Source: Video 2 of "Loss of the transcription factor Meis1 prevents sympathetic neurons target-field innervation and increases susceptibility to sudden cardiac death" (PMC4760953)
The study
The authors delete Meis1 in the peripheral nervous system of mice (PLAT-CRE::Meis1 LoxP/LoxP) and examine sympathetic neuron development, the control of heart rhythm and the transport of endosomes in axons.

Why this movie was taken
It is one of four videos, from wild-type and Meis1-deleted neurons, used to compare endosome movement. Superior cervical ganglion explants from E16.5 mouse embryos were grown with Ngf, electroporated after 24 h with Rab5-GFP (green, marks early endosomes) and filmed 24 h later by confocal microscopy at 37°C. It is a single panel showing axons in culture. The caption gives the genotype as Meis1-deleted; the legend of the related figure numbers the videos differently, so the genotype is not fully certain. The acquisition lasts 2 min in 40 frames, so about 3 s per frame if evenly spaced. No clock or scale bar is visible in the frames supplied.

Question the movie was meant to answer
Do Rab5-GFP endosomes in these axons move, pause or oscillate over 2 min, and if they move, in which direction and how fast?

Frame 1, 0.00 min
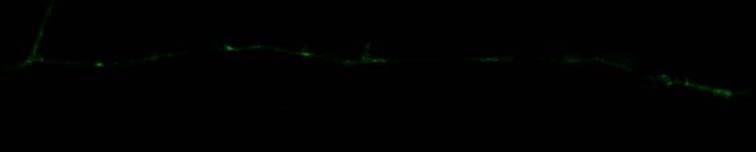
Sympathetic neurons in this explant depend on Ngf, which binds TrkA at the axon tip. In other work on these neurons, newly internalised TrkA in distal axons sits mainly in Rab5 early endosomes, but most TrkA carried back to the cell body is in Rab7-positive multivesicular bodies (PMC5811214). Rab5 therefore marks an early sorting stage as much as a carrier. Without Meis1, if the caption's genotype is right, the question is whether these early compartments still move normally; poor handling at this stage could starve the neuron of trophic support.

At this moment the axon holds Rab5-GFP in compact bright puncta, longer faint streaks and dim stretches between them. The puncta are probably endosomes. The smoother signal also outlines the side process and its junction, a short lateral protrusion midway and a brighter, irregular segment near one end, so part of it may be Rab5-GFP free in the cytoplasm, brightest where the axon is thick. The punctum in the close-up has a weaker tail beside it, either one large endosome or a cluster too tight to resolve. A single frame cannot show which endosomes are moving, and neither cell body nor growth cone is identifiable, so retrograde and anterograde cannot yet be assigned.

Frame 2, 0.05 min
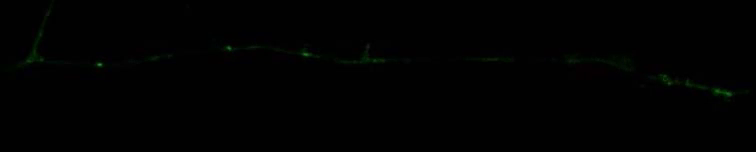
Most Rab5-positive endosomes in this axon are holding position, so over these 3 s they look paused or tethered rather than carried. The main puncta, the accumulation at the side-process junction and the irregular segment near one end all stay where they were. In other neurons a dynein-driven endosome can cover one to a few micrometres in this time, but there is no scale bar here to say how small a step would go unnoticed.

The one local change is beside the close-up punctum: its weaker tail has faded and the punctum looks rounder, while its centre stays put. A small endosome or tubule in the tail may have fused with the larger compartment, retracted or left the focal plane; flicker in so dim a signal could look the same. The faint streak farther along has shifted its brightest part slightly toward the punctum, too little and too diffuse to call transport. One interval cannot separate a brief pause from a lasting stall.

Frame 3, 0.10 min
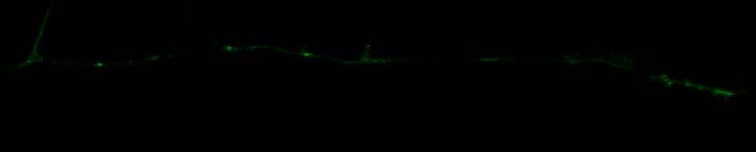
Over a second interval the Rab5-GFP endosomes still hold their places, so the stillness now spans about 6 s, making a single brief pause shared by all of them less likely. The three main puncta along the axon have not measurably advanced, and neither has the accumulation at the lateral protrusion.

The side-process junction keeps its triangular outline, with a Rab5-positive spot at each corner of its base and another partway up the process. The corner spot facing the long axon has lost about a third of its signal. A very faint patch now shows a short way along the thin shaft beyond it, so a small endosome could have left the corner. However, that stretch of shaft already held a continuous faint signal 3 s earlier, and what remains is close to background, so flicker or a focus change explains it as well. The spot in the side process has moved by no more than its own blur. In other neurons, cargo can pause at branch points, where microtubule tracks diverge, so stationary endosomes here need not reflect Meis1 loss.

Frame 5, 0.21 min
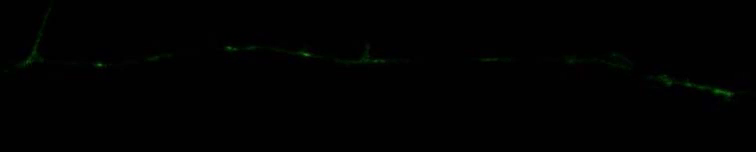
The Rab5-positive endosomes are still anchored along the axon after about 12 s. The main puncta and the accumulation at the lateral protrusion keep their spacing, with no measurable run in either direction. This fits cargo that is tethered or has its motors inactive or opposed, but the movie does not show which, and stationary endosomes also occur in healthy axons.

The clearest change is local: beside the close-up punctum, a weak tail now resolves into a second, smaller Rab5 spot, while the larger compartment barely shifts. Its return on the side where the tail had faded weakens my earlier suggestion of fusion and favours a tight cluster.

In the thin shaft beyond the junction, two very faint spots show and then a single one a little farther on, which could be a small endosome moving away from the junction. One of these sites was already lit at the start, though, and all are near background, so I would not assign a run. In the dim stretch before the irregular segment, a compact spot appears for one frame on the edge of a wider part of the axon; it is not confined to the GFP channel, so compression or noise is likelier than an arriving endosome.

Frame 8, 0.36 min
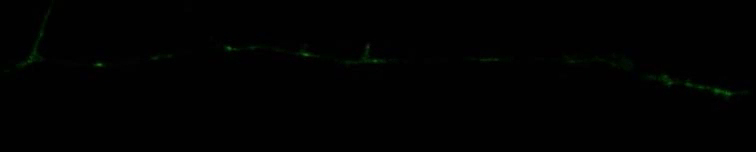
Over about 9 s more the Rab5-positive endosomes along the main axon still do not travel: the main puncta and the accumulation at the lateral protrusion keep their spacing, extending the stillness to roughly 20 s. That is long for a shared pause and favours tethered or motor-inactive compartments, though stationary early endosomes are also common in healthy axons.

The one candidate movement is in the side process. A spot nearer the junction is lost in the first 3 s, while Rab5 signal slightly farther out strengthens and then holds still. An endosome may have taken one short step away from the junction and stopped. But the outer site is where the side process held its spot from the start, at the same brightness, until it dimmed at 0.21 min, so a fixed endosome recovering its signal is the likelier reading.

At the junction, the corner spot facing the long axon stays at about two-thirds of its starting brightness. Its dimming has therefore lasted, and although a small loss of Rab5 is possible, a slight change in focus would do the same.

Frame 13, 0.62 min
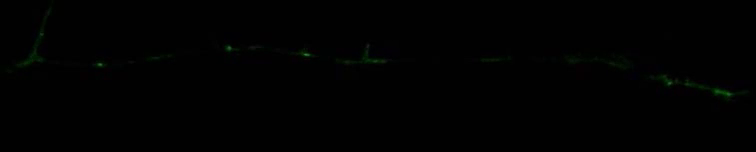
Early endosomes in this axon remain confined: over another 15 s or so the main Rab5-GFP puncta keep their spacing, bringing the stillness to about 37 s with no resolved run toward either end. A stall this long is better explained by compartments docked to the cytoskeleton or lacking productive motor activity than by brief pauses, but that is inference, and the movie does not show whether Meis1 loss is the cause.

In the irregular segment near one end, two neighbouring Rab5 concentrations trade brightness, first one and then the other standing out, and the one nearer that end is strongest at the close. Neither crosses the gap between them, so this looks like separate endosomes jiggling in a cluster or drifting through focus. Flicker could do the same, so I would not call it oscillatory transport.

In the side process, the outer spot weakens and then sharpens again at the same place, which favours fixed endosomes of varying brightness over the earlier possible step.

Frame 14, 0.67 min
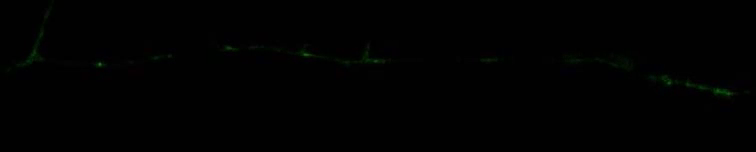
The early endosomes stay where they are, so about 40 s have now passed without a resolved run in either direction. At the end of the irregular segment, the elongated Rab5-GFP accumulation and its weaker neighbour keep the same separation. The larger one only dims and becomes more uneven, as expected if several docked endosomes lie too close together to resolve.

Other compartments dim at the same time: the punctum midway between the junction and the lateral protrusion loses its compact peak and looks drawn out along the axon, and the next one weakens. Rab5 leaving so many separate membranes together within 3 s is unlikely, so a slight focus change or image compression is the better reading. The faint streak nearer the junction brightens at its end away from the junction. An endosome could have shifted briefly within it, but this is no larger than its earlier flicker, so I would not assign it a direction.

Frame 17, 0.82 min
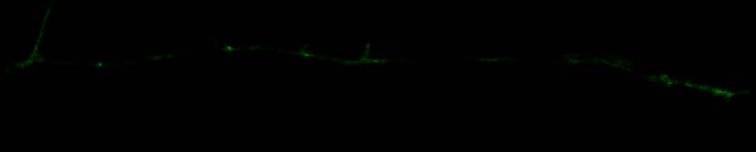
The early endosomes remain docked, so the stillness now reaches about 49 s with no resolved run. The punctum midway between the junction and the lateral protrusion regains its compact peak within 3 s and keeps it, in the same place. Its Rab5 had therefore not left the membrane, which supports the focus or compression reading of the earlier dimming.

In the faint streak nearer the junction, the spot at the far end disappears, returns and disappears again at one position. This argues against the brief shift I considered and fits a fixed compartment near the detection limit.

Beyond the lateral protrusion, another faint streak lengthens at both ends without a spot leaving it. A tubular endosome could be extending, or neighbouring weak compartments could be coming into view, but spreading both ways is not directed transport. Toward the irregular segment, dim Rab5 patches shift slightly back and forth, too weakly to separate confined jiggling from noise.

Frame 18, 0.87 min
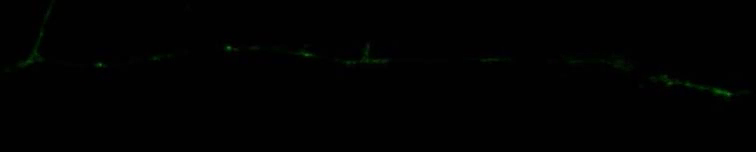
The early endosomes remain docked, extending the stillness to about 52 s: the main Rab5-GFP puncta, the junction and the lateral protrusion all keep their spacing, with no run in either direction.

The largest change is in the dim stretch leading to the irregular segment. The weak Rab5 patch nearer the lateral protrusion loses its compact peak and spreads into two faint parts on either side of it, the stronger one slightly toward the protrusion. Its neighbour breaks from a short streak into separate spots along the same path. A tubular endosome could be changing shape, or small endosomes could be jiggling within a cluster, but signal this close to background, further altered by compression, could look the same without any movement. Because the two patches keep their separation and nothing crosses the gap, I would not assign a direction or speed.

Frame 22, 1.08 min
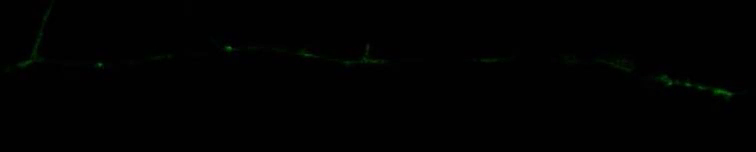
The early endosomes along the main axon remain docked: the main Rab5-GFP puncta, the junction and the lateral protrusion keep their spacing, so about 65 s have passed without a resolved run. Lasting tethering or lack of productive motor activity still fits best, though neither is seen directly.

The punctum nearest the lateral protrusion loses about a quarter of its peak and looks more spread out, while its centre stays put. Some Rab5 may have left its membrane, or the endosome may have tilted or slipped slightly out of focus; it has not moved away.

In the dim stretch before the irregular segment, a compact Rab5 spot stands out, 3 s later one brightens farther toward that segment, and after another 3 s the signal forms a sloping streak reaching farther still. One endosome could have made a short run. However, the first site also lit up at 0.00 and 0.56 min, and the second has held signal in most earlier frames, so fixed compartments brightening in turn are likelier.

In the faint streak nearer the junction, the far-end spot briefly returns and fades at its old position, again favouring a fixed compartment.

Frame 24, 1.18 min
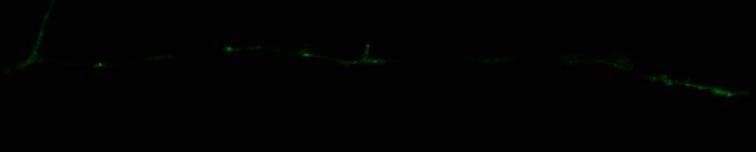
Most early endosomes remain docked, now for about 71 s: the main Rab5-GFP puncta, the junction and the lateral protrusion keep their spacing. The new activity is at the near edge of the irregular segment, where the cluster dims slightly on its side facing the lateral protrusion. A separate spot then stands out in the weak Rab5 tail beyond it, while the cluster's brightest compartment stays put.

A small endosome may have separated from the cluster and moved a short way toward the lateral protrusion. But this tail has been visible since early in the movie, and a weaker spot has shown at the same place in many frames, so a fixed compartment brightening for one frame is more likely. Without a cell body, the direction could not be called retrograde or anterograde in any case.

In the dim stretch, the sloping streak I considered a possible short run first breaks up into diffuse signal, and then a compact spot returns where one stood at 1.03 min. Nothing travels onward, so that reading is weaker still.

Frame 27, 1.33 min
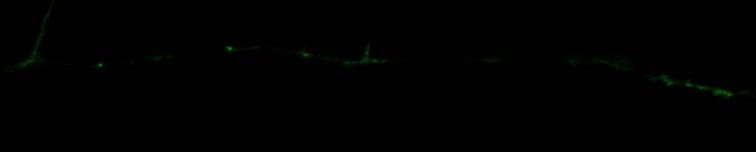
The early endosomes remain docked at about 80 s: the main Rab5-GFP puncta, the junction and the lateral protrusion keep their spacing, with no resolved run in either direction.

At the junction, Rab5 signal becomes patchier along the arm leading away from the long axon, and two neighbouring concentrations stand out by the end. Both sites already held signal and neither shifts along the arm, so this looks like several fixed endosomes varying in brightness or focus. The weak corner facing the long axon brightens and fades in place again.

Beyond the lateral protrusion, the faint streak shortens as its half toward the irregular segment sinks to background, and it stays short for all three frames. A tubular endosome could have retracted, but its core has not shifted, so loss of a signal already near background is likelier.

At the near edge of the irregular segment, the separate spot I considered a possible departure blends back into the tail and then shows weakly again at the same place, and nothing travels toward the protrusion. That favours a fixed compartment over an endosome leaving the cluster.

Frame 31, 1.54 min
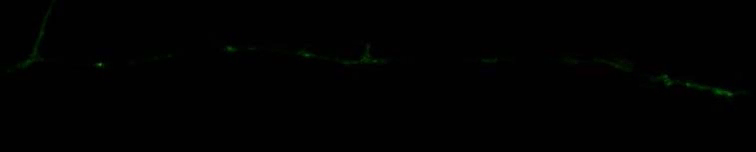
The early endosomes remain docked at about 92 s: the main Rab5-GFP puncta, the junction and the lateral protrusion keep their spacing, with no resolved run in either direction.

The change is within the irregular segment. The elongated Rab5 accumulation at its end narrows, and its strongest signal gathers on the side facing the lateral protrusion, spreads along its length, then gathers there again. Its weaker neighbour stretches toward it for one frame and draws back without crossing the gap. Several docked endosomes jiggling within a varicosity could do this, as could a tubular endosome changing shape, but the accumulation looks blocky at the start, so compression accounts for some of the narrowing. Because the changes reverse within 3–6 s with no net displacement, they are not transport, and too irregular to call oscillation.

Beyond the lateral protrusion, the faint streak again shortens and lengthens around one position, which supports a fixed compartment near the detection limit.

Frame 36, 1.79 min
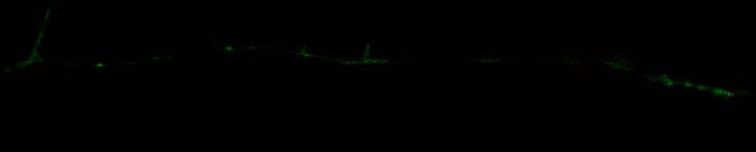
The early endosomes remain docked, now for about 107 s, with the main Rab5-GFP puncta, the junction and the lateral protrusion keeping their spacing. In the irregular segment, a weak Rab5 spot between the elongated end accumulation and its neighbour stands out more sharply for about 12 s. This compartment has not just arrived: it has held the same place since the start of the movie, usually merged more closely with the signal around it. A small gain in Rab5 is possible, but a slight improvement in focus would look the same. A row of closely spaced compartments along this segment, each keeping its position, fits docked endosomes or small swellings of the axon.

In the side process, the outer spot dims, sharpens and blurs again around one position, while Rab5 signal nearer the junction alternates between two sites without a continuous path. The outer patch on the arm leading away also brightens twice at the same site. These repeats favour several fixed endosomes with varying brightness or focus over cargo passing through the branch, and none supports a direction or speed.

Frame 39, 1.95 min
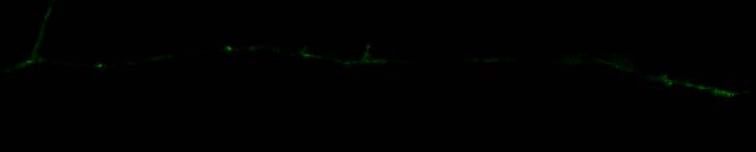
The early endosomes remain docked to about 117 s, almost the whole recording: the main Rab5-GFP puncta, the junction and the lateral protrusion keep their spacing. These compartments are therefore best described as stationary, with local jiggling or flicker but no measurable directed speed or regular oscillation. Tethering or unproductive motors could explain this, but without a matched wild-type axon here it cannot be attributed to Meis1 loss.

In the dim stretch before the irregular segment, a compact spot appears for one frame in the gap between two weak Rab5 patches, then is replaced by a sloping streak. A small endosome could have darted out and back, but the spot is not confined to the GFP channel and lies where a spot has flickered before, so compression is more likely.

In the irregular segment, the neighbour farther from the end accumulation fades while the spot between them stays at its usual place, so the two look joined in one streak. This fits closely packed, fixed endosomes whose separation is barely resolved.

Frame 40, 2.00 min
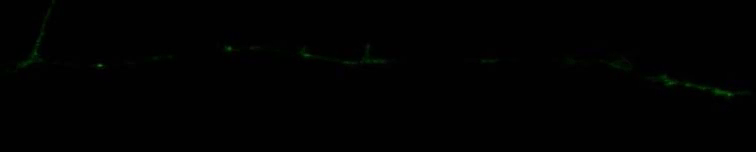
The early endosomes finish the 2 min where they began: the main Rab5-GFP puncta show no resolved run and a net shift well under a fifth of their own width, much of it shared drift. At the near edge of the irregular segment, the cluster's brightest compartment holds its centre while its Rab5 signal stretches toward the end accumulation. A tubular endosome may be extending, or a close neighbour may be coming into focus, but one frame of so weak a signal cannot be called departure.

What did change is brightness: the main puncta end about a sixth dimmer and the faint streaks about a third dimmer or more, while the irregular segment keeps its level. Bleaching alone should dim them all, so a slow focus change probably contributes.

For the question asked, these endosomes are mostly stationary, with no measurable speed or regular oscillation. In the study's videos labelled wild type, sampled the same way, some endosomes do run and reverse, so such runs would probably have been seen here; very faint ones could still be missed. Docking or unproductive motors would explain the stillness. Neither TrkA nor motors are seen, and one axon of uncertain genotype cannot show a Meis1 effect.

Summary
Sympathetic neurons take up Ngf-bound TrkA at axon tips. In other work on these neurons, fresh TrkA endosomes carry Rab5, but most long-range retrograde TrkA travels in Rab7-positive multivesicular bodies (PMC5811214). Rab5-GFP marks the early endosomes here, not their cargo or motors, and some of it may be free in the cytoplasm. From 0.00 to 2.00 min, the main puncta along the axon and the Rab5 accumulations at the side-process junction and lateral protrusion kept their spacing, with no resolved run. Changes were local: the close-up punctum's tail faded and then returned as a second spot (0.05–0.21 min), and side-process spots varied around fixed sites. Possible short steps in the thin shaft beyond the junction (0.10–0.21 min), the dim stretch (0.97–1.08 min) and the tail of the irregular segment (1.18 min) fell at or near sites that also lit up at other times. Brightness declined slowly in the main puncta (about a sixth) and faint streaks (about a third or more), but not in the irregular segment. Docking or unproductive motor activity probably explains the stillness. Axonal Rab5 endosomes elsewhere range from stationary to highly processive (PMC6385319), so stillness alone does not show a Meis1 effect.

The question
Partly answered. The readily detected endosomes were stationary: the main puncta ended within a fifth of their own width of where they began. No directed run, and therefore no transport speed, could be measured, and local flicker was too irregular to call oscillation. The near-3 s sampling is not the main limit: in the two videos of this study labelled wild type, also 40 frames in 2 min, several endosomes run, pause and reverse. The other video labelled Meis1-deleted shows mostly stationary compartments and a few short shifts. A sustained run by an endosome about a fifth as bright as the main puncta would probably have been detected, one a tenth as bright only about half the time. Without a scale bar there is no displacement in micrometres, and without an identified cell body or growth cone there is no anterograde or retrograde axis. The contrast fits slower transport without Meis1, but this axon is also dimmer and smoother in signal, the captions leave genotype uncertain, and two axons per group cannot establish the effect.

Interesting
First, Rab5 signal stays concentrated at the side-process junction and lateral protrusion throughout. These may be sites of endosome docking or sorting, or simply thicker axon holding more cytosolic Rab5-GFP. I am confident of the persistence, but not of the cause. Co-imaging a cytosolic volume marker and microtubules would test this, with photobleaching to show whether new endosomes arrive.

Second, the irregular segment holds a row of closely packed compartments that keep the same places for the whole 2 min while their relative brightness varies. It could be a string of small varicosities where endosomes dock, or crossing neurites. Confidence in the fixed positions is high, in their identity low to moderate. A membrane marker, super-resolution imaging and photoactivated Rab5 would distinguish these.

Third, the faint streak beyond the lateral protrusion varies in length about a fixed core, and from about 1.23 min is mostly short. A tubular endosome may be remodelling, but confidence is low because the streak fades over the movie and its ends reach background. Faster volumetric imaging of uncompressed data, with a retromer or sorting-nexin marker, would test it.

